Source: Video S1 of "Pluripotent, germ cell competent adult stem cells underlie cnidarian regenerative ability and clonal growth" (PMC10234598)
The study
The authors ask what cell types one adult stem cell (i-cell) of Hydractinia symbiolongicarpus can form. They fuse colonies of a transgenic female donor (clone 106) and a wild-type male recipient (clone 291-10), cut out a piece of recipient stolon containing one donor i-cell, and follow the colony that grows from it.

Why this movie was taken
It is part of the test of the germ line. It films a planula larva from a cross between eggs spawned by a grafted colony and wild-type 291-10 sperm. The donor carries two reporters: Piwi1::GFP (green, i-cells and germ cells) and β-tubulin::mScarlet (red, differentiated cells; also maturing eggs). The recipient carries neither, so reporter fluorescence marks donor descent. There is one field of view; the first frame appears to be red fluorescence and the last white light, but the paper does not describe the imaging. Time interval and scale are not given.

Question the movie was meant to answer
What do the larva's fluorescence, shape and behaviour show about its origin and condition?

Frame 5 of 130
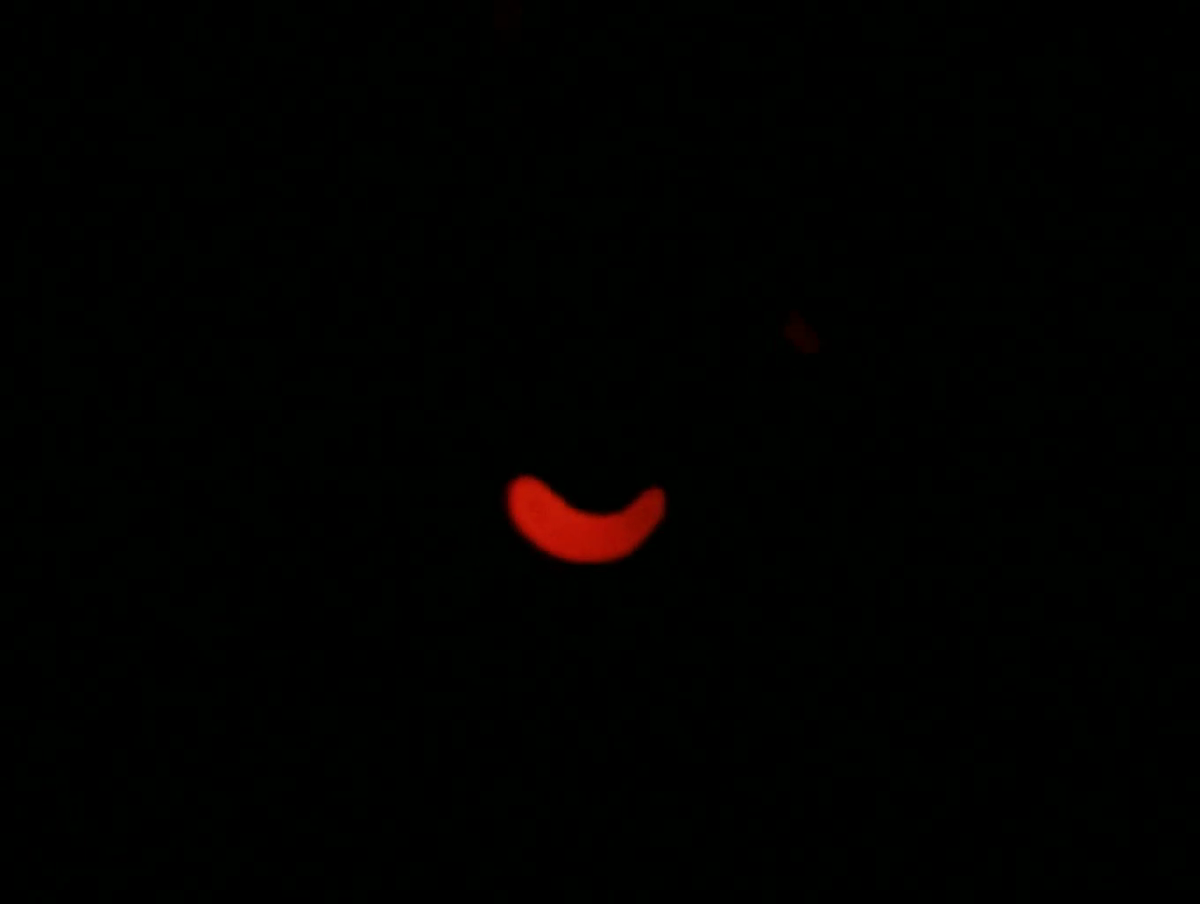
This is a planula, the larva of Hydractinia: an outer ciliated epidermis around an inner gastrodermis, with i-cells, nerve cells and stinging cells among them. In this species planulae generally glide on cilia and bend with contractile fibres in their epithelial cells, usually broad anterior end first, until bacterial cues trigger settlement and metamorphosis into a polyp. The experiment uses the larva as a test of the germ line. Its father was wild type, so a donor transgene could have arrived only through the egg, and the recipient tissue in the grafted colony carries no reporter.

The larva carries β-tubulin::mScarlet along its whole length, which points to an egg of donor descent. The signal alone cannot separate mScarlet made by the larva's own differentiated cells from protein loaded into the maturing egg, and Piwi1::GFP cannot be judged in this view. The embryo has already built an elongated body axis, with one broad end, probably anterior, and a narrower, dimmer end, probably the posterior tail. The body is bent into a crescent, probably because epithelial cells along the concave side are shortened. A single frame cannot tell active bending from a fixed curve, so later movement will be the test of its condition.

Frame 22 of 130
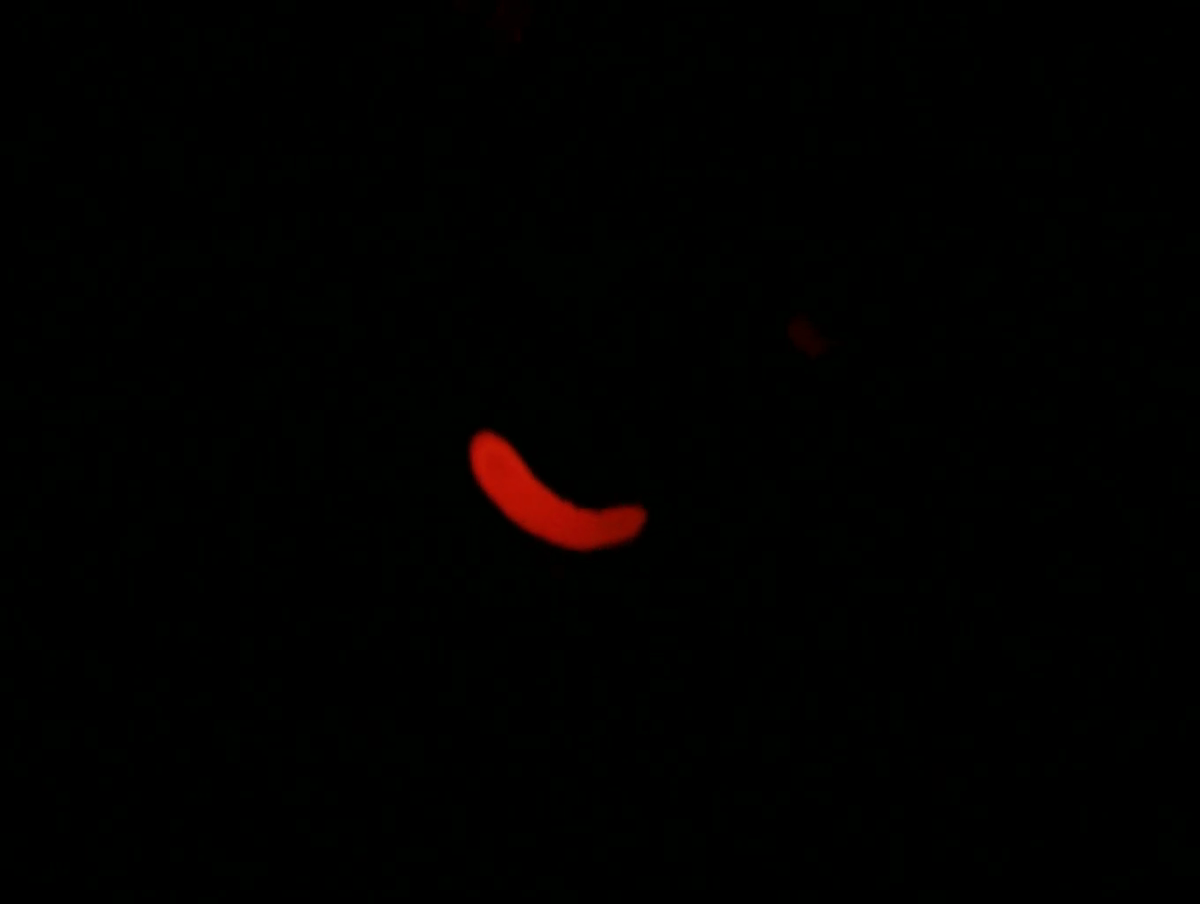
The larva is alive and actively changing shape: it is uncurling and pushing its broad end forward, so the crescent was not a fixed curve. The front half straightens and the whole body grows somewhat longer and slimmer, most quickly at the start, while the sharpest bend is now nearer the narrow end. The fibres on the concave side are probably relaxing, and fibres running around the body may be squeezing it longer, although tilt could add to the apparent lengthening. Small notches along the inner bend suggest that the epidermis there is still compressed and folding.

Later in the interval both ends shift toward the broad end while a faint neighbouring object stays nearly in place. This fits slow crawling or ciliary gliding and supports calling the broad end anterior, though cilia are not resolved. The β-tubulin::mScarlet signal stays along the whole body, so the egg's donor transgene or protein is present in a larva with working contractile tissue.

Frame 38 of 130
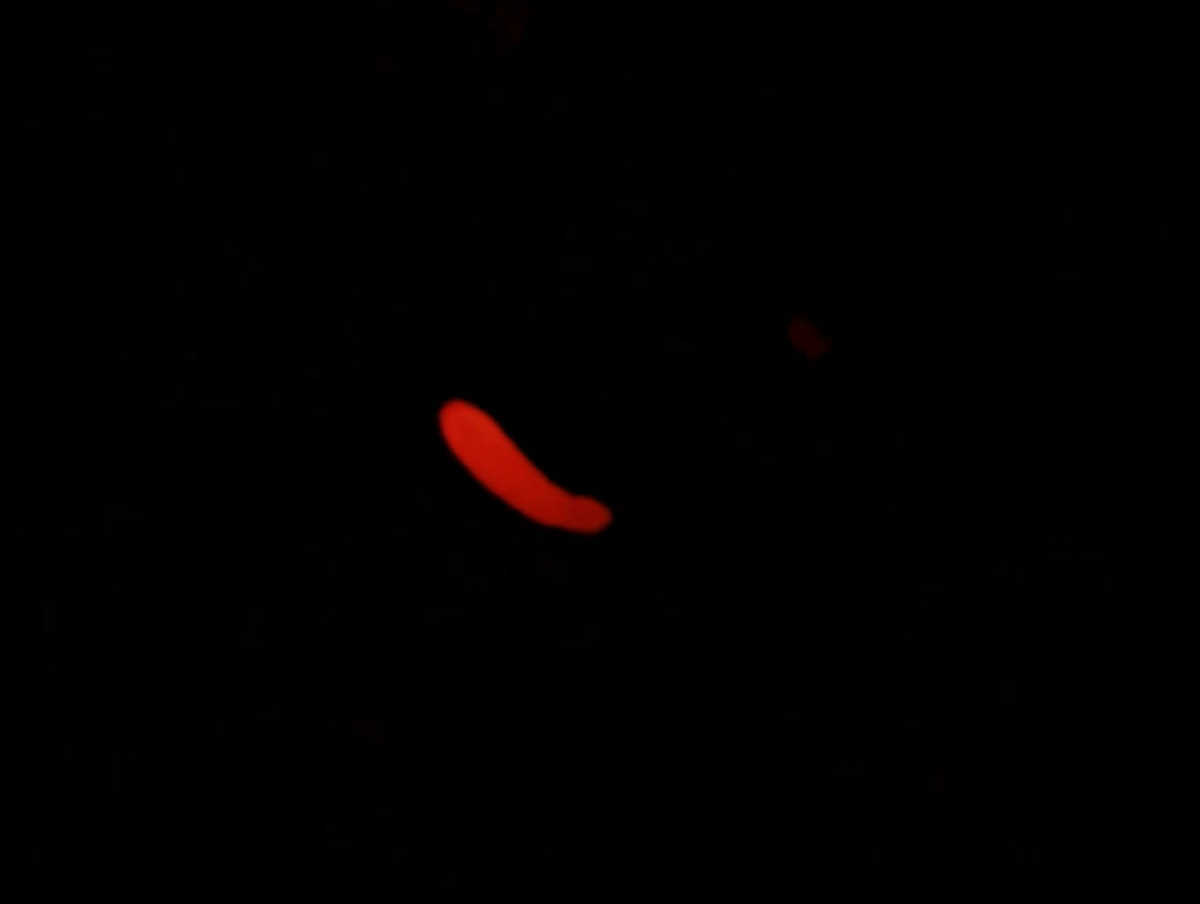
The larva keeps moving with its broad end leading. Both ends advance by a similar amount, roughly a fifth of a body length, while the faint neighbour hardly moves. This strengthens the reading of the broad end as anterior. Progress without a clear cycle of stretching and shortening fits ciliary gliding better than crawling by contraction, although the cilia are still not resolved. The recording repeats some pictures, so the speed within this interval cannot be read.

The trunk straightens and the remaining bend shifts toward the tail, probably as fibres on the concave side relax. Unlike in the previous interval, the body does not clearly lengthen. The front looks slightly thicker, so uncurling, rather than squeezing by circular fibres, explains most of the change. A shallow waist forms in front of the short, blunt tail, perhaps from local contraction or a remaining fold; a tilted tail could look similar.

β-tubulin::mScarlet persists from end to end, so the larva of apparent donor-egg descent coordinates posture and movement, but whether it makes this mScarlet itself remains open.

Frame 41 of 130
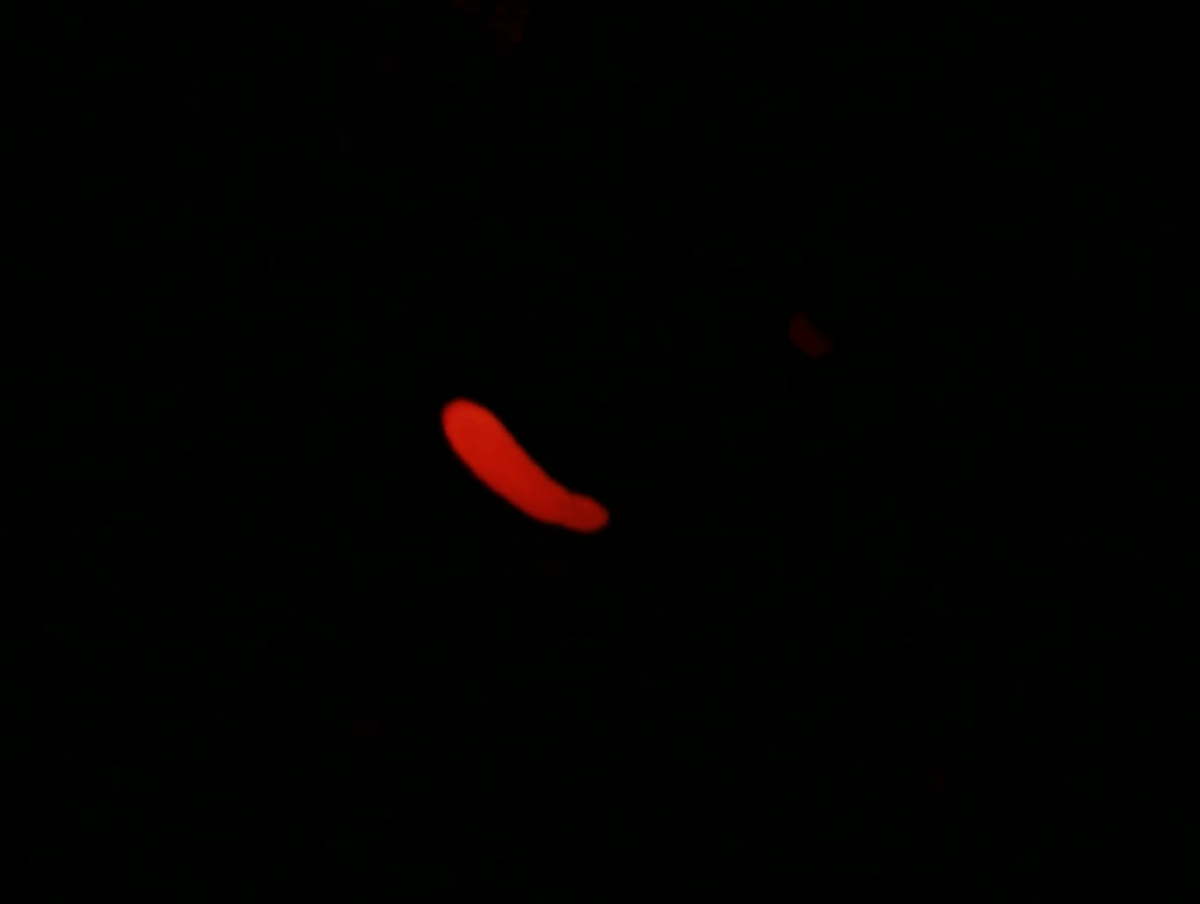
The larva probably shortens slightly along its axis and stops advancing for the moment. Its tail tip draws in toward the trunk while the broad front end holds still or slips back a little, by hardly more than the faint neighbour's own small shift. The body ends a few percent shorter, the front looks a touch rounder, and the notch in front of the tail is slightly sharper. Mild contraction of lengthwise fibres in the epithelial cells, strongest near the tail, would explain all of this, because a body of nearly constant volume thickens as it shortens. A small tilt of the tail could give a similar outline.

This brief shortening slightly weakens my earlier case for gliding by cilia alone, since contraction may contribute to movement, but one small pull does not establish a crawling cycle. β-tubulin::mScarlet still runs the whole length without clear change, so it adds nothing new about the larva's origin.

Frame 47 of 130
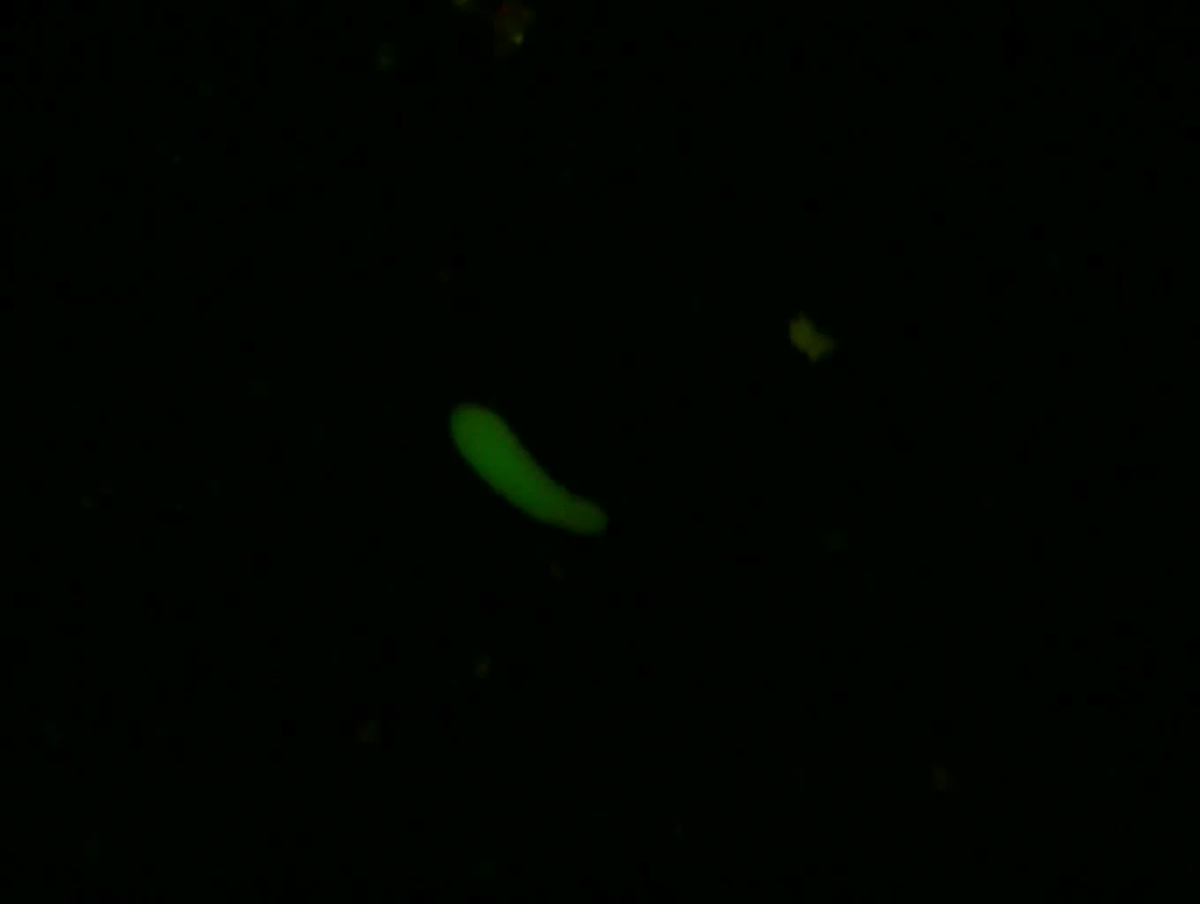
The larva also gives signal in what appears to be the Piwi1::GFP view, switched in after a short dark gap, so it probably carries both donor reporters. With wild-type sperm and unmarked recipient tissue, this strengthens the case for a donor-derived egg. The signal is strongest along the middle of the trunk and fades at the rim and both ends. In Hydractinia larvae i-cells lie in the endoderm, the future gastrodermis [PMC9449814], which fits. Thickness alone explains the pattern less well, because β-tubulin::mScarlet faded less in almost the same posture: the front end has about two-thirds of the peak here but had over nine-tenths then, and the tail has about half rather than two-thirds. The brighter mScarlet view may have been near its ceiling, which would flatten its contrast. No separate cells stand out, so GFP loaded into the egg, perhaps held with the yolk, blurred i-cell signal and autofluorescence all remain possible. Nearby debris glows too, although with a different spectral mix from the trunk.

The broad front draws back slightly while the tail tip and debris barely move, leaving the body a few percent shorter. Lengthwise epithelial fibres are probably still contracting mildly, although the dimmer edge in this view may exaggerate it. Forward movement has not resumed.

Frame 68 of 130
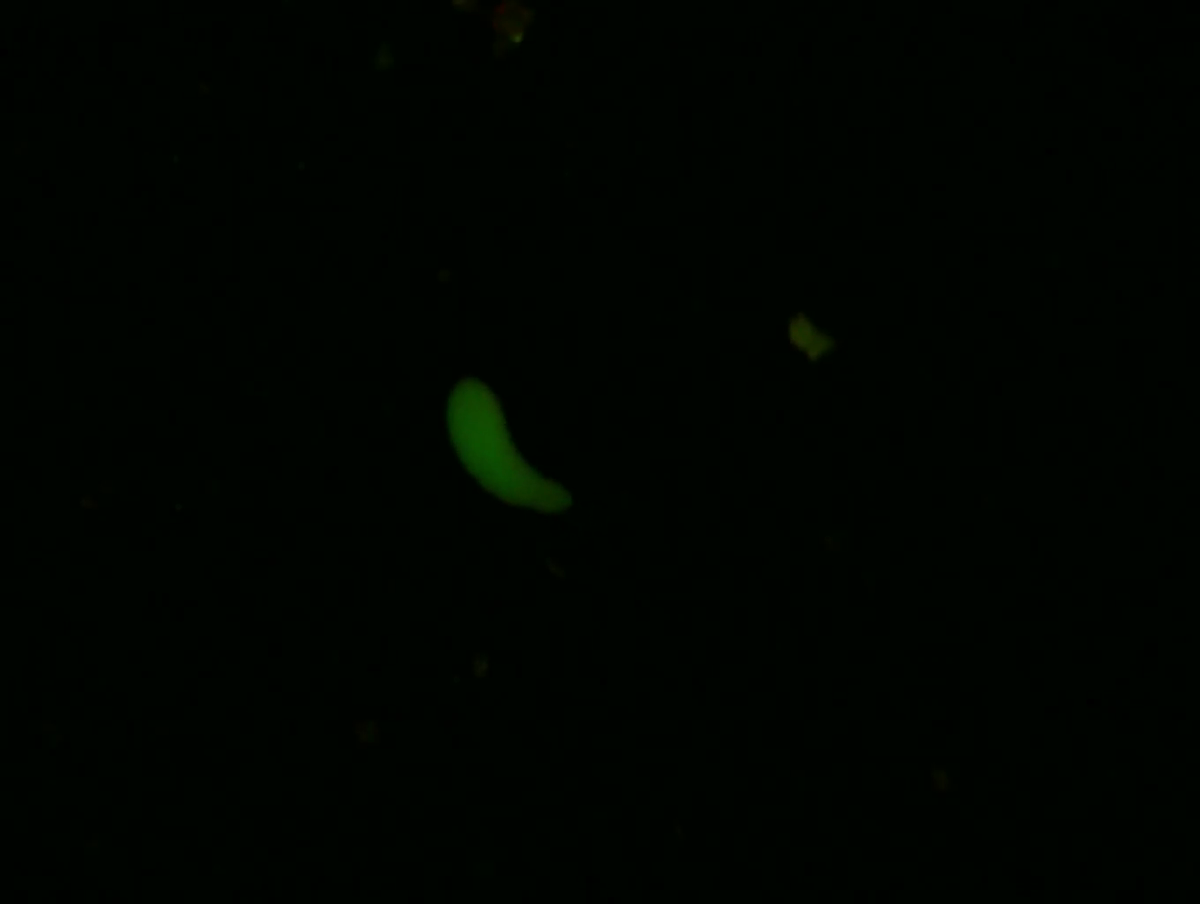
The larva resumes moving after its pause, and now it turns as it goes. The broad front first draws back a little and swings toward the concave side while the tail tip stays put. Then the front pushes ahead and the tail follows, while the neighbouring debris holds its place. The turn probably comes from epithelial fibres shortening on the concave side. The trunk also becomes slightly thicker and the body shorter, so some lengthwise contraction is probably added, though tilt could contribute.

Front contraction followed by tail movement makes muscular steering likely, while the later advance of both ends still fits gliding on unresolved cilia. The earlier notch before the tail softens as the tail tapers, so it was a passing fold or contraction, or an effect of tilt, rather than a fixed constriction.

The apparent Piwi1::GFP signal travels with the trunk and stays weaker in the tail through the turn. It therefore belongs to the larva, but without distinct cells i-cells still cannot be identified.

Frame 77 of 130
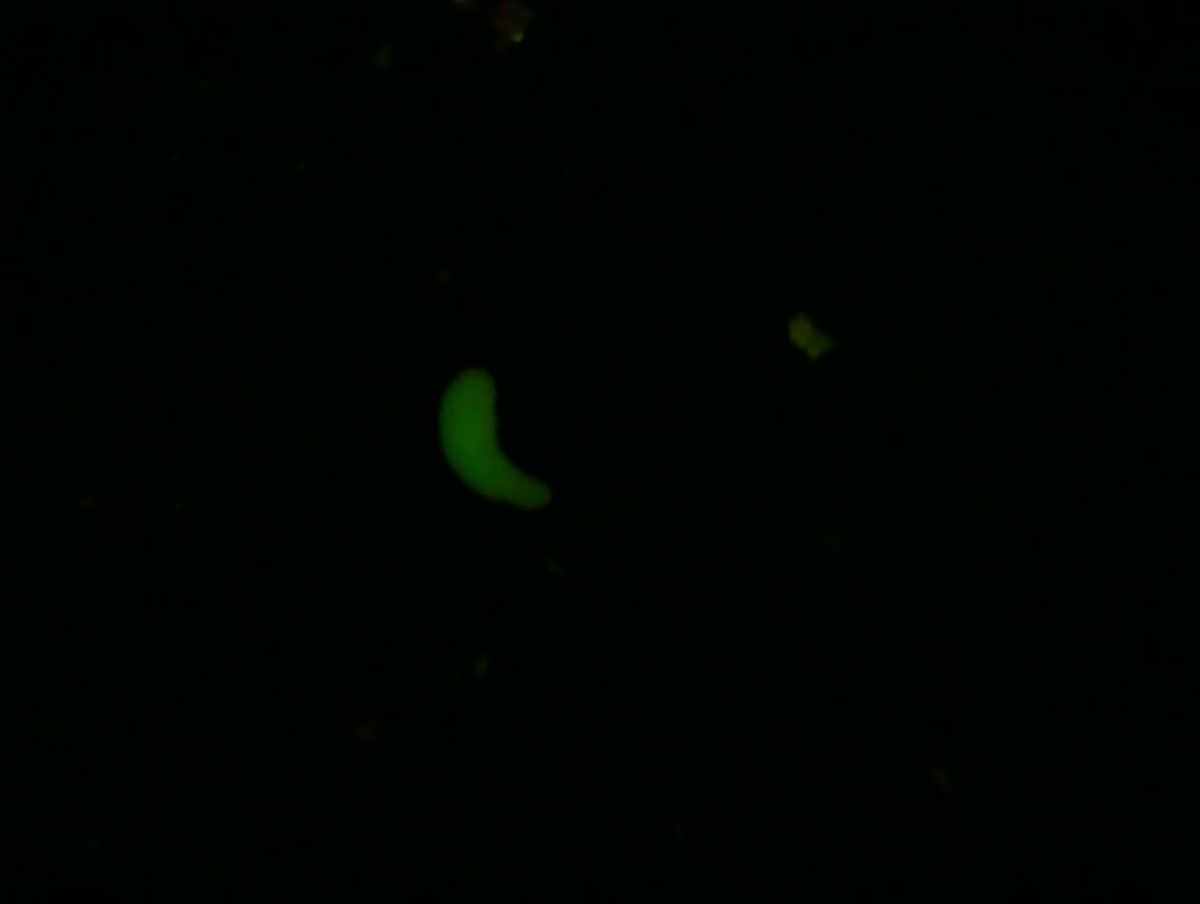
The larva keeps turning toward its concave side, and its rear now moves before its front. The tail draws in along its own axis while the front tip stays nearly in place and the mid-trunk bows outward. The front then pushes forward and swings inward, with the tail still following and the nearby debris fixed, so the larva is more strongly bent but has also advanced. Epithelial fibres are probably shortening along the concave side while ciliary gliding carries the body around the curve, though a wave of lengthwise contraction starting near the tail could also begin this way.

My last note had the front leading and the tail following. This reversed order argues against a fixed front-to-tail sequence and suggests that bending and forward drive are combined flexibly.

The apparent Piwi1::GFP signal stays strongest in the trunk and weaker in the tail and along the concave rim, even as the body bends. Inner-layer i-cells, thicker tissue or egg-loaded GFP would each fit, so its source is still unresolved.

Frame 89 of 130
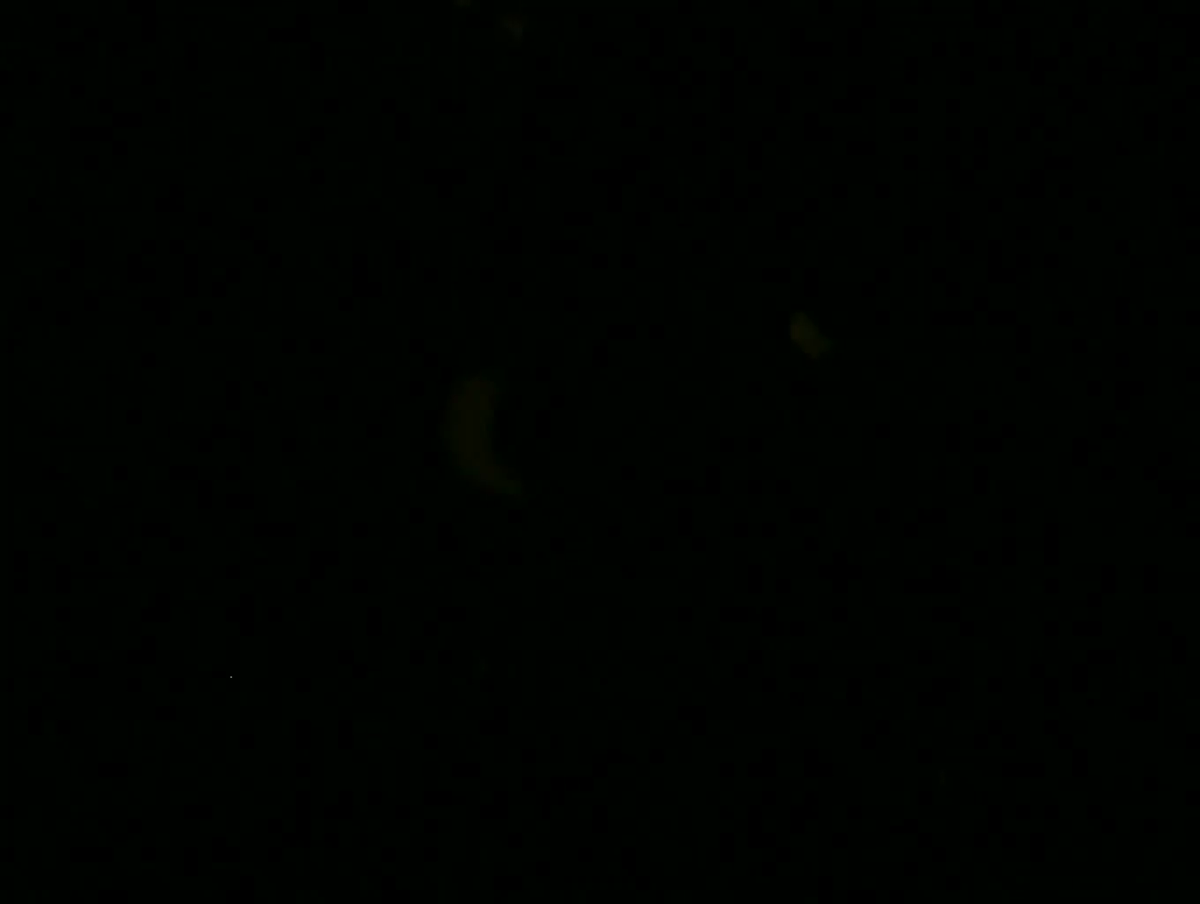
The larva continues forward along its curve while its signal fades. The tail tip draws in by roughly a seventh of a body length, further than dimming alone would explain, while the trunk keeps nearly the same place. A faint front end appears slightly further round the bend, so gliding along the curve is the likeliest reading, although the front is too dim to exclude some shortening from the tail.

The apparent Piwi1::GFP signal almost disappears, but the debris dims too. It falls in steps rather than gradually, so a change of light or filter explains this better than cells losing GFP. A reporter protein held inside cells would not normally vanish from a whole body at once and take inert debris with it.

The larva was much brighter than the debris and now looks no brighter, so it has lost proportionally more. If the light path is changing, that difference suggests most of the earlier trunk signal was spectrally distinct from the debris glow, which modestly favours GFP over broad autofluorescence. Video residue in so dark a frame could mislead, and egg-loaded GFP remains possible.

